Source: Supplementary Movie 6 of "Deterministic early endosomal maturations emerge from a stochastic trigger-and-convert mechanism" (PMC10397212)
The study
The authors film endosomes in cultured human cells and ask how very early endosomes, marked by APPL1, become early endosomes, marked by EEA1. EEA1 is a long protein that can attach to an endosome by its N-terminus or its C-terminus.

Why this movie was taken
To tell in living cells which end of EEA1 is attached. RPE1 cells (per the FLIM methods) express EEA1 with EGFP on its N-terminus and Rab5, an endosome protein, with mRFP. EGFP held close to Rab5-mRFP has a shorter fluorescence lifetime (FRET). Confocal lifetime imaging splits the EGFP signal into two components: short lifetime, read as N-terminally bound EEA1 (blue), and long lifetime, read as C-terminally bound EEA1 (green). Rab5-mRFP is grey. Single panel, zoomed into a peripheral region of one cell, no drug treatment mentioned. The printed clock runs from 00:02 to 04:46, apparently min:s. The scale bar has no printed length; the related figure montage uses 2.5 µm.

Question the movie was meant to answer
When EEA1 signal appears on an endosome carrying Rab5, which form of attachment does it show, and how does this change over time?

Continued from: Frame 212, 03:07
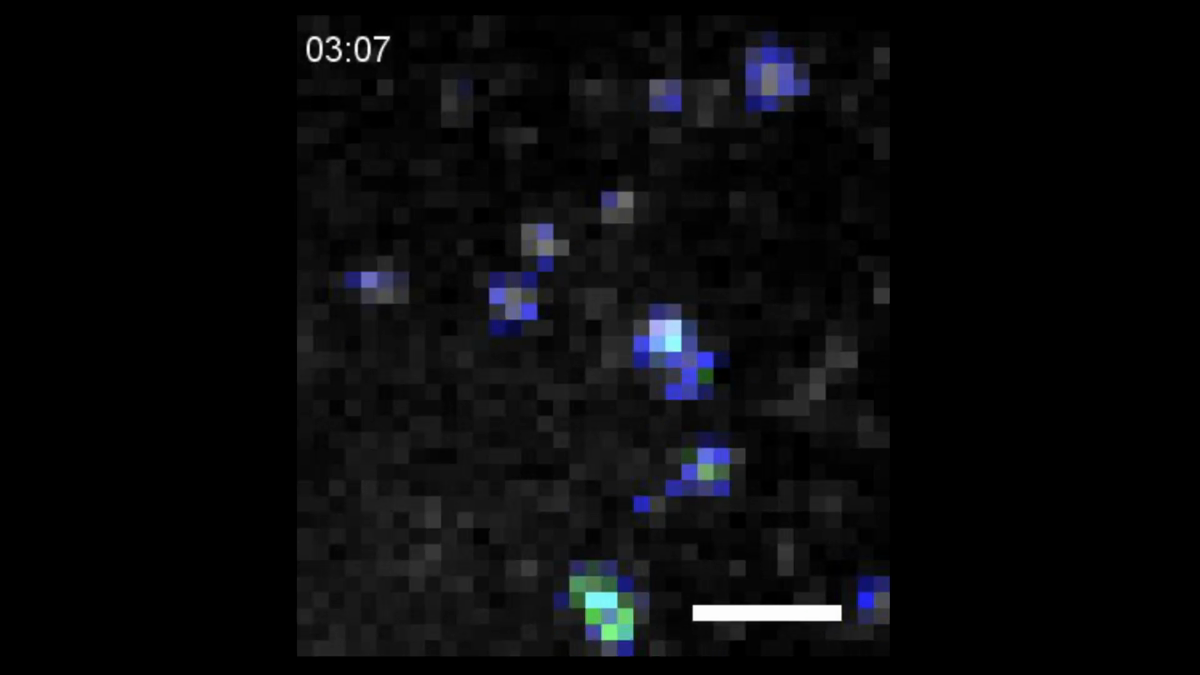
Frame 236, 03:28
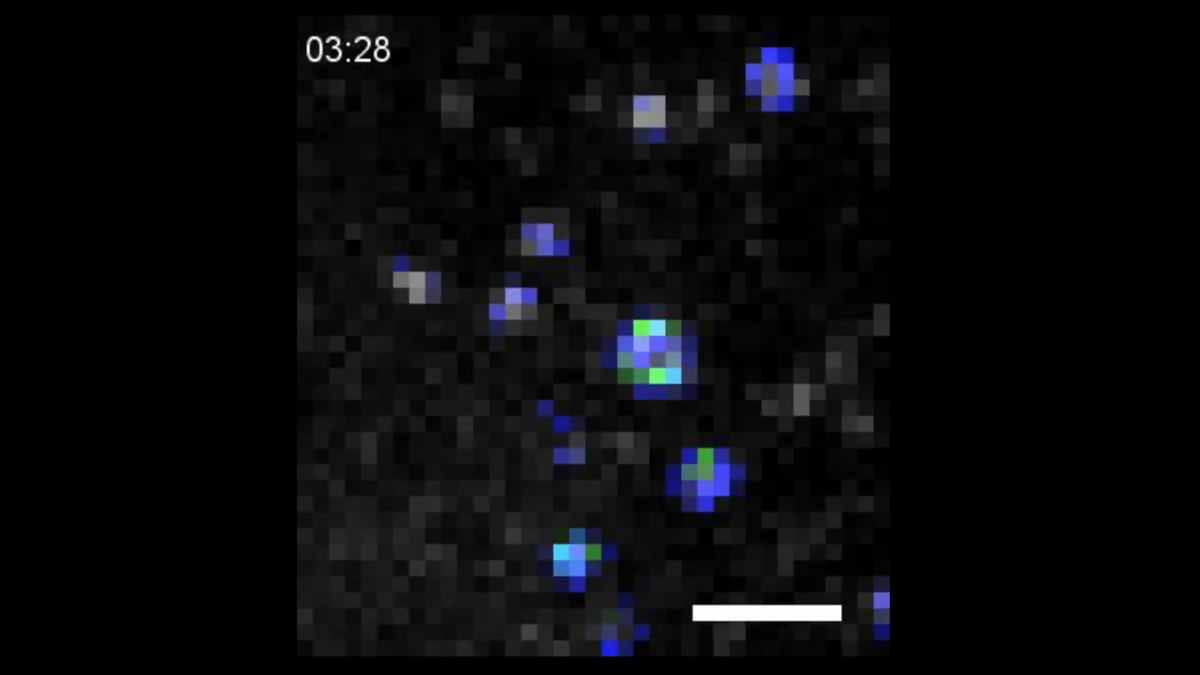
The central EEA1-bearing pair now behaves more like a single endosome, as expected if tethering has led to fusion. The bright end, rich in Rab5 and EEA1, is still distinct at 03:07–03:20, then the body rounds into a ring with C-terminal patches on opposite sides by 03:28. Its Rab5 signal is close to the sum of the two before they met, and its C-terminal signal more than doubles. Fusion followed by mixing within the shared membrane would explain this, although tight docking remains possible.

The lower pair stays one C-terminal-rich or mixed body until 03:22, then splits. The upper half leaves with far more C-terminal EEA1 than the compact endosome brought in, while the lower half, formerly the richer one, is faint and N-terminal. Simple docking should leave each coat unchanged, so brief fusion and fission, exchange of EEA1, or the two swapping places while overlapped are all possible; the lower one may also be leaving focus. I keep the name compact endosome for the upper half, but its identity is uncertain.

Between 03:22 and 03:28 the N-terminal specks left from the ring-like endosome move away from the small central neighbour by about half the scale bar, probably along a microtubule, and settle above the compact endosome. The small puncta still show only fluctuating N-terminal EEA1; a Rab5-bright one that has moved up near the top holds little, so abundant Rab5 does not ensure retention.

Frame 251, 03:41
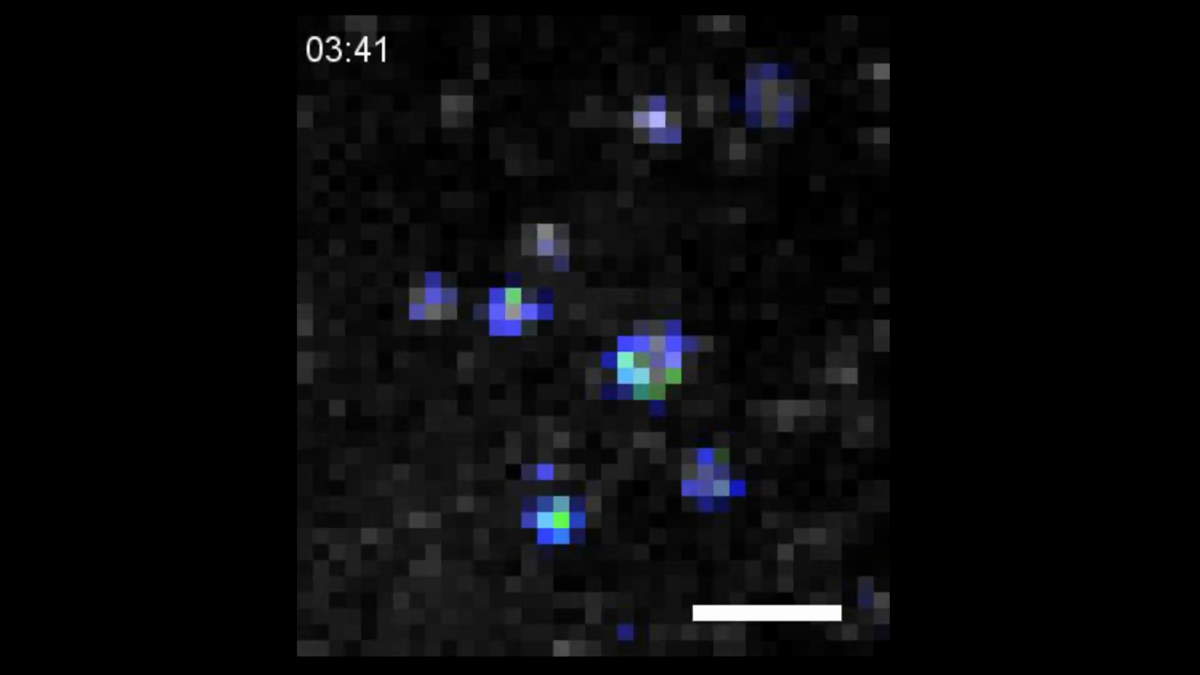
A small Rab5 endosome left of the centre is capturing more EEA1, and the N-terminal form leads. This punctum, the lower of the two neighbours, has carried only N-terminal signal since about 02:30. Its coat grows by about three-quarters from 03:35, with no matching rise in Rab5, and after more than a minute of pure N-terminal binding a C-terminal trace appears at 03:38 and reaches about a tenth of the coat at 03:41. That order fits capture by Rab5 before FYVE docking, perhaps as local PI3P rises, but the trace is only about a pixel wide and must persist. Its upper neighbour instead loses most of its EEA1 by 03:41 while keeping Rab5, so initial capture remains reversible.

The central body stays a single, mixed ring whose C-terminal patches shift around the rim, which strengthens the fusion reading. The compact endosome moves up beneath the faint N-terminal body that was the ring-like endosome, keeping its C-terminal pool, while its former lower partner fades to a speck with little Rab5, probably leaving the focal plane. The small central neighbour's C-terminal share peaks at about a third at 03:30–03:33, then it turns mainly N-terminal, so its C-terminal share is still unstable.

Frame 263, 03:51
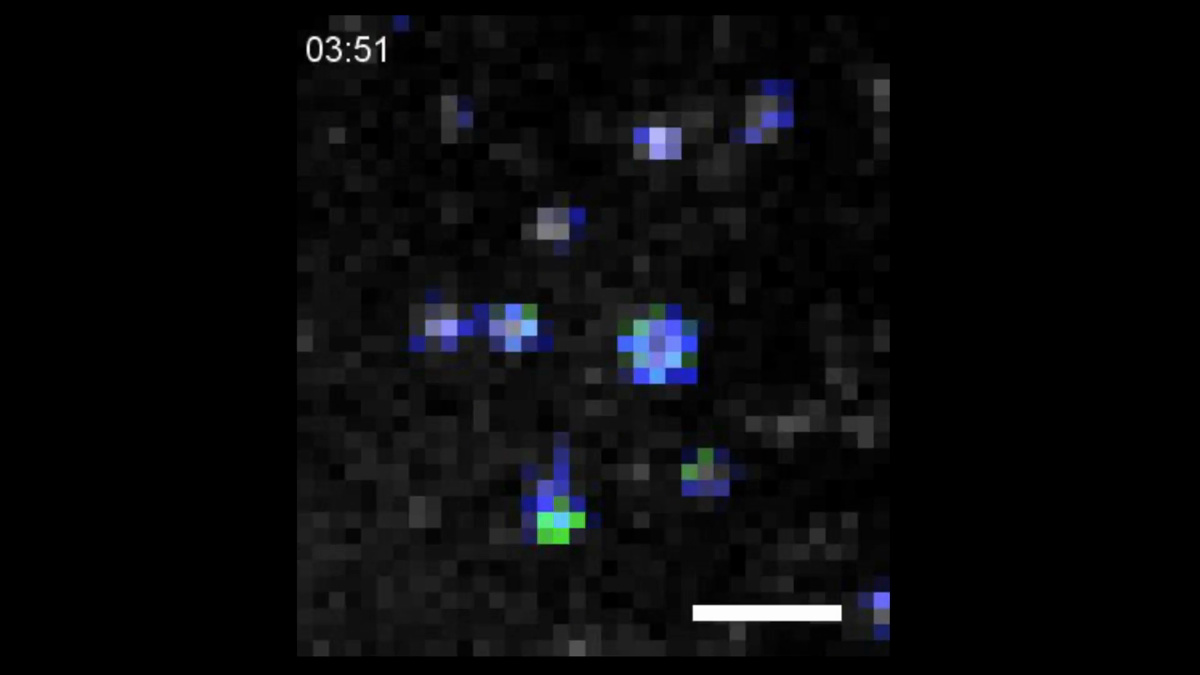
The lower of the two left puncta now looks like an endosome moving from N-terminal capture to C-terminal docking. The C-terminal trace that appeared at 03:38 recurs in every image to 03:51 within its N-terminal pool, at about a tenth to a sixth of the coat, so it is less likely to be noise, particularly as N-terminal-only endosomes nearby show no such trace. Probably FYVE docking is joining Rab5 binding as PI3P rises, although the share still varies. The upper neighbour remains Rab5-rich, with only a passing rise in N-terminal EEA1 at 03:46–03:48.

The compact endosome comes into contact with the faint body above it, probably what is left of the former ring-like endosome. That body, almost bare of EEA1 at 03:43, regains N-terminal signal, which connects the two by 03:48 and forms a narrow N-terminal extension from the C-terminal-rich compact endosome at 03:51. EEA1 bridging the two endosomes would give this pattern, but the faint body is probably not a young endosome, having carried a mixed coat earlier, and a tubule or optical overlap is possible. The compact body itself dips to mainly N-terminal at 03:48, then recovers.

The central ring remains one body, its C-terminal patches moving from lower to upper rim before becoming more evenly mixed.

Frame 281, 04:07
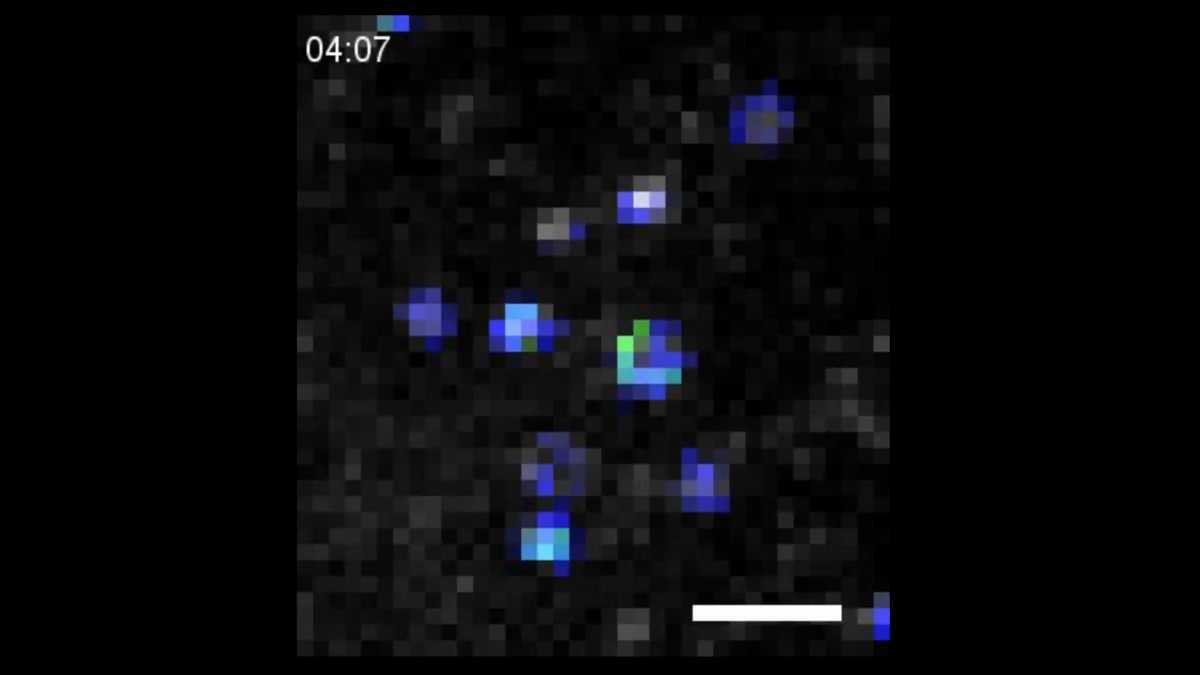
The lower left punctum continues its uneven shift toward C-terminal docking. Its C-terminal share shrinks to a trace at 03:54–03:59, while N-terminal EEA1 still accumulates, and recovers from 04:01 to reach about a fifth of the coat at 04:04, the largest yet, in a stronger mixed coat by 04:07. N-terminal capture still came first, but the dip shows that C-terminal attachment is not yet locked in, perhaps because PI3P is near the threshold for stable FYVE binding. Its upper neighbour gains N-terminal EEA1 at 03:54 and falls back toward Rab5 alone, while the leftmost, top and upper-right Rab5 endosomes keep essentially N-terminal EEA1 as the top one moves down toward the centre.

The extension above the compact endosome resolves into a faint ring of N-terminal EEA1 at 03:56, about the size of the former ring-like endosome, with N-terminal signal at their junction at 04:07. This favours two endosomes, possibly tethered, over a simple tubule. If it is the ring-like endosome, EEA1 is returning to it in the N-terminal form first. The compact body keeps a C-terminal share.

The central ring stays mixed with shifting C-terminal patches; its small neighbour is now almost purely N-terminal.

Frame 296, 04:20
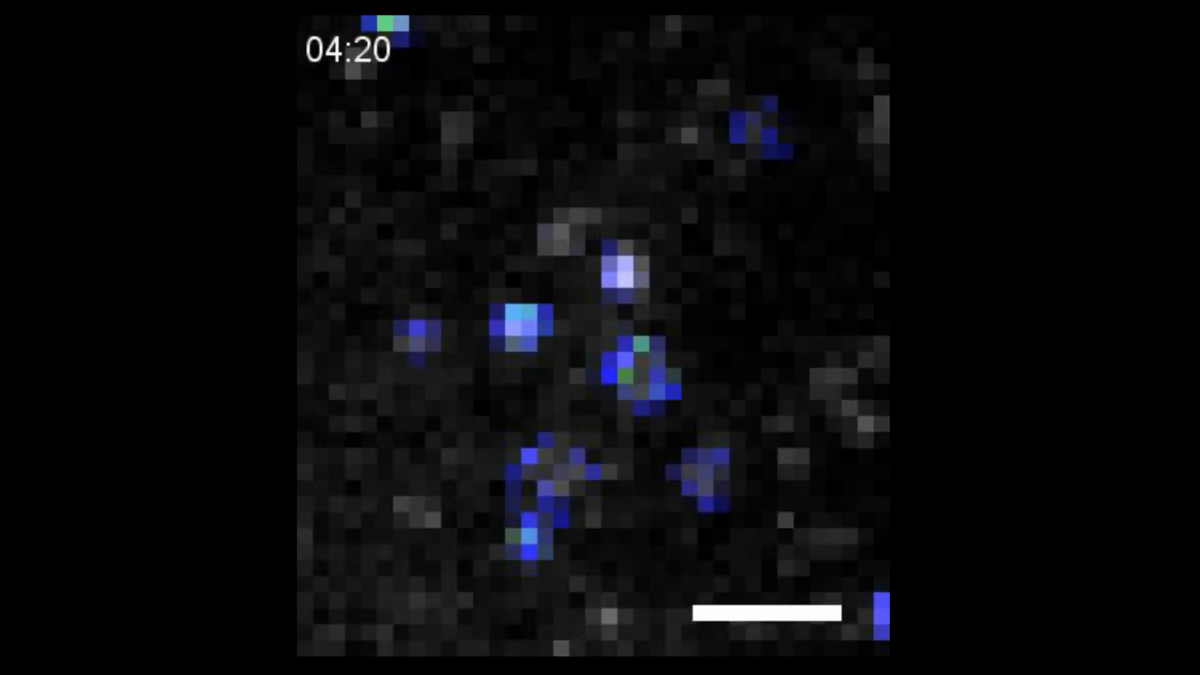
The lower left punctum continues toward C-terminal docking. Its C-terminal share reaches about a third of the coat at 04:09 and nearly that at 04:14, the largest yet for this endosome, drops to about an eighth at 04:17 and is mixed at 04:20. The N-terminal pool persists throughout, so FYVE docking is probably becoming more frequent without replacing Rab5 binding. Its upper neighbour gains N-terminal EEA1 at 04:12–04:17 and is almost Rab5 alone by 04:20, another reversible capture.

The body above the compact endosome, probably the former ring-like endosome, is recoating: its N-terminal EEA1 and Rab5 both grow, with almost no C-terminal share, while the compact endosome loses most of its C-terminal signal by 04:20. The two share a continuous outline from 04:12. C-terminal signal stays confined to the compact end, whereas fused membranes should let EEA1 mix, so docking through EEA1 is more likely, though recent fusion remains possible.

The Rab5-bright top punctum, carrying N-terminal EEA1, moves further toward the central ring by 04:20, probably along a microtubule, but does not touch it. The ring loses Rab5 and most of its C-terminal signal, ending mainly N-terminal, so C-terminal docking is reversible here too, unless the ring is leaving focus.

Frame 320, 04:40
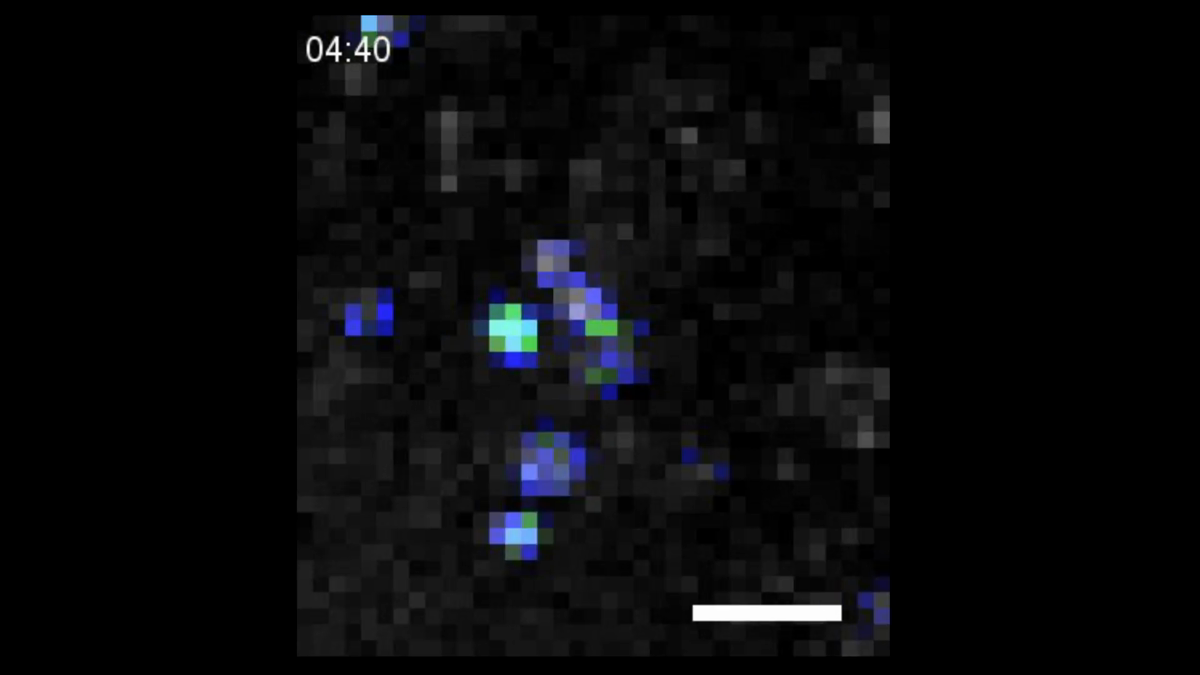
The lower left punctum now makes its clearest shift toward C-terminal docking. Its C-terminal signal rises from about 04:25 and at 04:40 makes up about two-fifths of a brighter coat that still keeps its N-terminal pool. After minutes of N-terminal capture and flicker, this sustained gain best supports the N-first order, probably because PI3P now stabilises FYVE binding while more EEA1 arrives.

The top punctum touches the central ring at 04:25, and at 04:27 stretches from it to the punctum's Rab5-rich upper neighbour. These two form one elongated, mainly N-terminal body that draws back from the ring and lies against it again by 04:40, consistent with EEA1 tethering young endosomes; fusion is unproven. The ring turns mostly N-terminal at 04:25–04:33, then regains C-terminal patches.

The compact endosome and its partner part by a narrow gap at 04:38–04:40, favouring reversible docking, while the partner, recoated with N-terminal EEA1, now shows recurring small C-terminal patches, again in the N-first order.

The upper-right endosome loses Rab5 and EEA1 together, and the small central one fades in both, so they are most simply leaving the focal plane and do not tell us whether capture ends without conversion. Until then the upper-right one had kept an N-terminal coat for about four minutes with no conversion.

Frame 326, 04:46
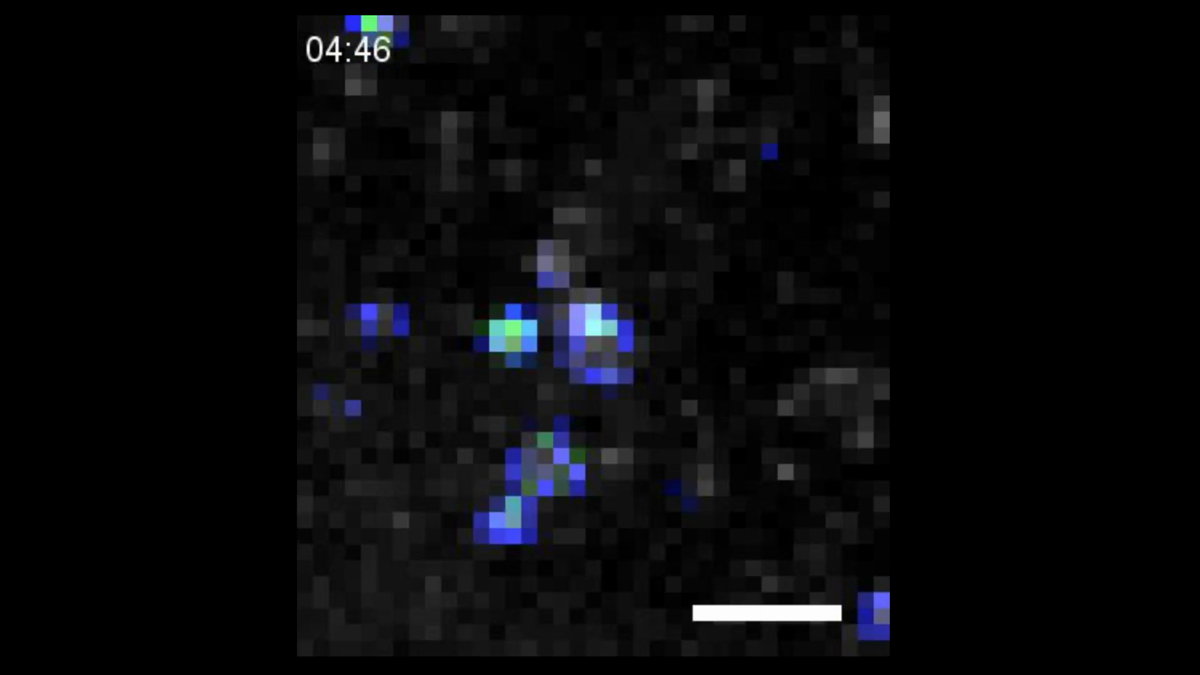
The lower left punctum keeps its newly gained C-terminal EEA1 to the end: the C-terminal share shifts within the coat at 04:43 and is concentrated in its core at 04:46, with N-terminal signal around it. Having begun with N-terminal capture, it remains the movie's best case for Rab5 binding followed by FYVE docking, probably as PI3P rises, though one mixed endosome does not show full conversion.

The central ring draws in the top punctum. Its Rab5-bright end gains a mixed EEA1 spot against the ring at 04:43, and by 04:46 the two share an outline. The upper neighbour stays behind, losing most of its EEA1 while keeping Rab5, so their elongated body was probably docked endosomes. This resembles the earlier central merger, but fusion cannot yet be told from tight docking.

The compact endosome, mostly N-terminal since about 04:12, touches its partner again, consistent with reversible tethering; the partner keeps small C-terminal patches in its rebuilt N-terminal coat. The leftmost punctum stays N-terminal, as it has for more than three minutes, so capture alone does not commit an endosome to rapid conversion.

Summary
Rab5 endosomes capture EEA1, a coiled-coil tether that can dock by either end. Other work shows that the N-terminus binds Rab5 while C-terminal docking also uses a FYVE domain that binds PI3P (PMC12162657). At 00:02 endosomes range from Rab5 alone to EEA1-rich, with either form dominant. The ring-like endosome, almost purely N-terminal at first, gained Rab5 and then C-terminal EEA1, nearly half its coat at 01:38–01:41, before losing all C-terminal signal by 02:20. Its remnant probably moved beside the compact endosome at 03:22–03:28 and recoated, N-terminal first. A small punctum left of centre held steady Rab5 with almost no EEA1 until 02:30, bound only N-terminal EEA1 for over a minute, showed C-terminal EEA1 from 03:38 and was about two-fifths C-terminal by 04:40. Probably Rab5 captures EEA1 and rising PI3P then stabilises its C-terminus, though PI3P was not imaged. Endosomes also met, probably through EEA1 tethers: two central ones merged or docked tightly from 02:54 and behaved as one ring afterwards.

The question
New EEA1 appears in the N-terminal form. The left punctum shows this best: Rab5 alone (01:57), N-terminal only (03:07), mixed (03:51), C-terminal-rich core (04:46). The small central endosome supports it: N-terminal from about 00:18, C-terminal added from about 02:02. The C-terminal share can then grow, but unevenly and reversibly, on top of an N-terminal pool that remains. The upper-right endosome stayed about 99% N-terminal for four minutes, so capture need not lead to quick conversion and C-terminal traces elsewhere are unlikely to be random misreadings. Full replacement is not shown. In another movie of this study, one endosome's N- to C-terminal ratio fell from about 1.5 to 0.75 over roughly 1,000 s, so this clip is probably too short. Focus and tethering from neighbours still limit each assignment.

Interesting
First, the left punctum's Rab5 was constant before and during first capture, and its upper neighbour repeatedly lost EEA1 while keeping Rab5. Rab5 activation or clustering, rather than amount, may trigger capture. I am moderately confident. Imaging a sensor for active Rab5 together with EEA1 would test this.

Second, C-terminal attachment reverses. The ring-like endosome lost its C-terminal EEA1 before its N-terminal EEA1, as Rab5 fell, which focus alone would not explain. PI3P turnover or a shrinking Rab5 domain could. My confidence is moderate. A PI3P probe with and without VPS34 inhibition, and photobleaching recovery, would separate these.

Third, the lower pair overlapped from 03:07 to 03:22 and parted with different coats: the upper half left richer in C-terminal EEA1 than the compact endosome had been, the lower half faint. Transient fusion, exchange of EEA1 or swapped positions could explain it, as could focus in part. My confidence is low. Faster volume imaging and a content-mixing assay would decide.

